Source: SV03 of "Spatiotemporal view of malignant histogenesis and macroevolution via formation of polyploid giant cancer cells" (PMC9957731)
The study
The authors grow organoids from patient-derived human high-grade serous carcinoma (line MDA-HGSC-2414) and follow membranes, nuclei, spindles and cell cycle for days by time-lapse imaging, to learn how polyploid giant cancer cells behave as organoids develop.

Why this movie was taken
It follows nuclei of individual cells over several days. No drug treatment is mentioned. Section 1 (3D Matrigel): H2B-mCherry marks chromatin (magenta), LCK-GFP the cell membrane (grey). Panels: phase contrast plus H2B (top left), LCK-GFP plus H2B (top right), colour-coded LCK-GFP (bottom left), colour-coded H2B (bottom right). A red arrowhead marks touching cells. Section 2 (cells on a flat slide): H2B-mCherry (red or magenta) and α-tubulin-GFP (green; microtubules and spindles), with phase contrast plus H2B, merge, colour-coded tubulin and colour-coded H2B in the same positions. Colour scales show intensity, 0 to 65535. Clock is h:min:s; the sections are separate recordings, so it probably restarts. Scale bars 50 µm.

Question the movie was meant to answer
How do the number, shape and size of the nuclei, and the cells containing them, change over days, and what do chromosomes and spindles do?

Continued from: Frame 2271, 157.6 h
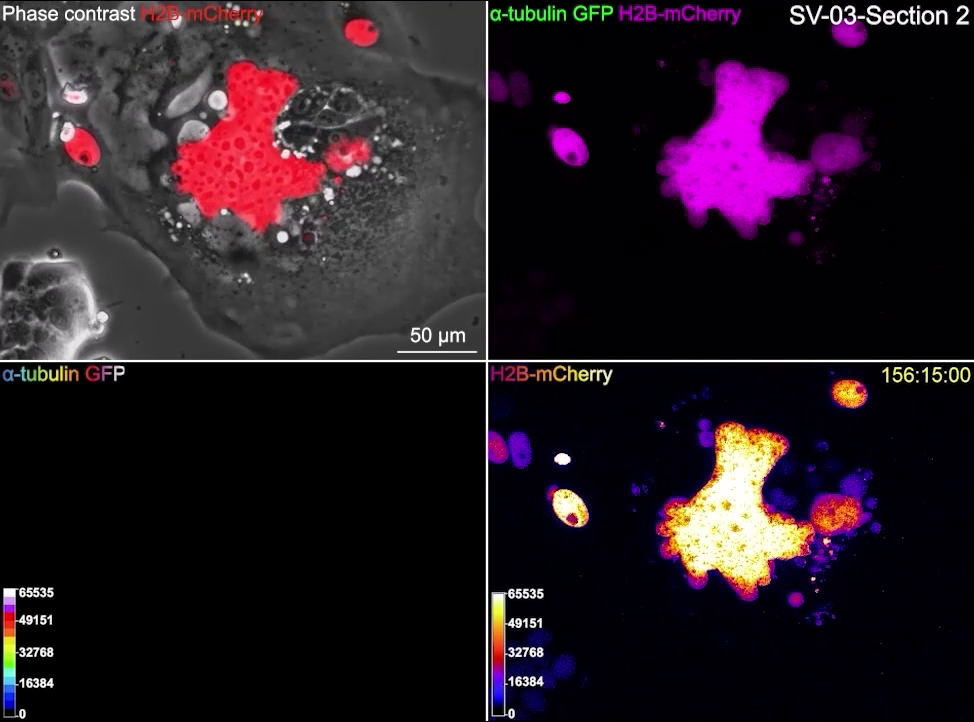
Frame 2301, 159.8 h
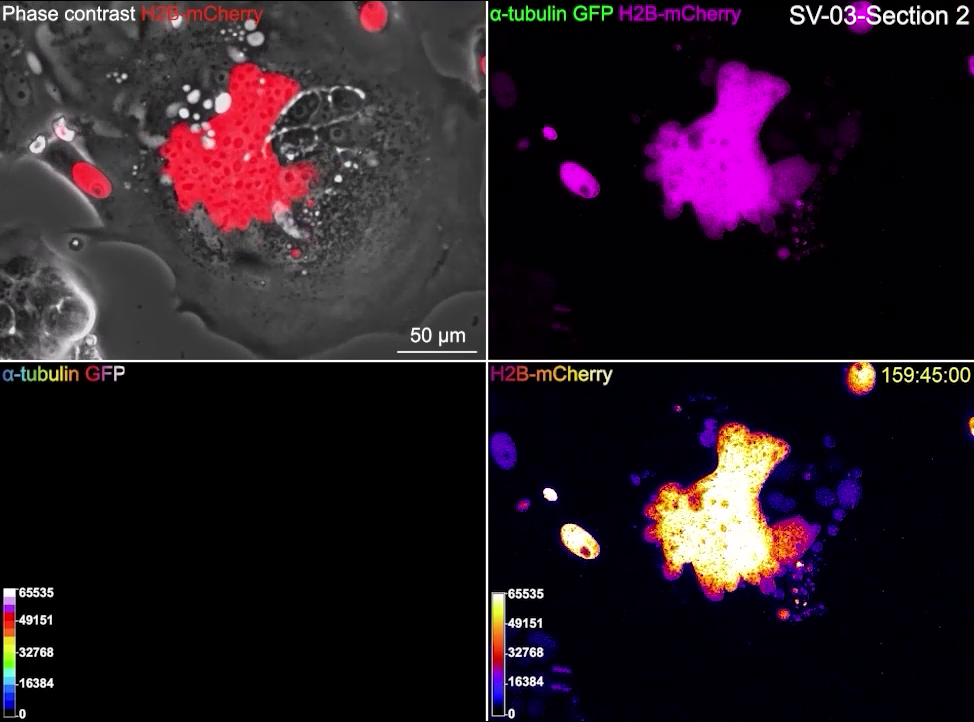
A neighbouring cell completes a bipolar chromosome separation while the giant cell stays in interphase. In the clustered cells nearby, faint H2B-mCherry condenses by 158:15 on the clock, forms a single narrow bar at 158:45 and 159:15, then two parallel bars about 10 µm apart at 159:45, as expected for metaphase followed by anaphase. Some cells here therefore still segregate chromosomes in two sets, although cytokinesis is not yet visible. The contrast with the giant cell is informative: its chromosomes never formed a single flat plate during two roundings of about 1.5 and three hours, so its many-pointed chromatin is not simply how this culture divides.

In the giant cell, the separate dimmer nucleus moves roughly 30 µm to abut or overlap the main mass, whose adjacent lobe shortens. Microtubule motors or actomyosin flow could pull them together. The brightness boundary persists, so nuclear fusion is not shown. On the opposite side, phase-bright vesicles gather and a cleft opens in the chromatin beside them by 159:15, consistent with further indentation. The bright-rimmed network in the older notch opens into longer loops, so its vacuoles are probably still remodelling.

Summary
These ovarian carcinoma cells stay giant by repeatedly entering mitosis and failing to divide. In Matrigel, the smaller of a touching pair formed a metaphase plate at 7:30 (P1 clock) and became apparently binucleate; the pair shared one outline by 21:30, through fusion or enclosure. The joint cell then condensed its chromosomes at 35:30, 70:30 and 113:30 (P1) and 59:15 (P2). It pinched into lobes at 37:30, scattered chromatin into separate clusters at 71:30 and bulged at 63:15 (P2), but each time returned to one main cell. It grew between mitoses from about 39 to 66 µm. At the last mitosis a small chromatin-containing body was extruded; it later died, probably.

On the flat slide, an already giant cell rounded at 29:45, pinched into at least three lobes at 31:15, drew back a bud and respread by 32:15 with extra chromatin bodies. It rounded again at 92:15, showed several-pointed chromatin at 94:45–95:15 and respread from 95:45. It then stayed in interphase to 159:45, remodelling its nucleus amid vacuoles.

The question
Largely answered for nuclei and cells, less so for spindles. Nuclei become larger, multilobed and surrounded by separate nuclei or micronuclei, mostly after failed mitoses; exact counts are unreliable because lobes overlap. Cells enlarge between mitoses: the rounded flat-slide cell grew from about 62 to 79 µm, roughly doubling its volume. Chromosomes condense, are partly pulled into several groups, then decondense together, whereas a small neighbour forms one plate and two parallel sets (158:45–159:45). Several α-tubulin-GFP foci at 28:45 suggest multiple poles, but tubulin saturates during rounding, so poles cannot be counted. Furrow regression is seen at 37:30 (P1) and 31:15–32:15 (Section 2); elsewhere slippage and failed segregation cannot be separated. In other work, cytokinesis becomes less reliable as ploidy rises (PMC9959281). H2B brightness does not measure ploidy.

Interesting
First, the Matrigel cell may have enclosed its partner. Its LCK-GFP-rich region dispersed in most of its mitoses and returned, so much of it is probably Golgi and endosomes. Yet a small chromatin body kept its own LCK-GFP ring through the last mitosis (60:15–61:15, P2) and was then extruded. Entry soon after the smaller cell's mitosis resembles mitotic entosis (PMC5505699). Confidence is moderate. Differently labelled partners, a Golgi marker and confocal stacks would test it.

Second, mitotic attempts recur about 35 and 43 hours apart in the Matrigel cell and 63 hours apart on the slide, with growth between, so these cells cycle rather than merely swell. Whether DNA replicates each time is unknown; a cell-cycle sensor with DNA quantification would show it.

Third, large vacuoles form beside or over the flat cell's nucleus and indent its chromatin, after the second mitosis (100:15–103:45) and again in interphase (138:15–140:15). Indentation is fairly likely; a lasting role in lobe formation is uncertain. Dextran and lysosome dyes, with PIKfyve or macropinocytosis inhibitors, would test this.

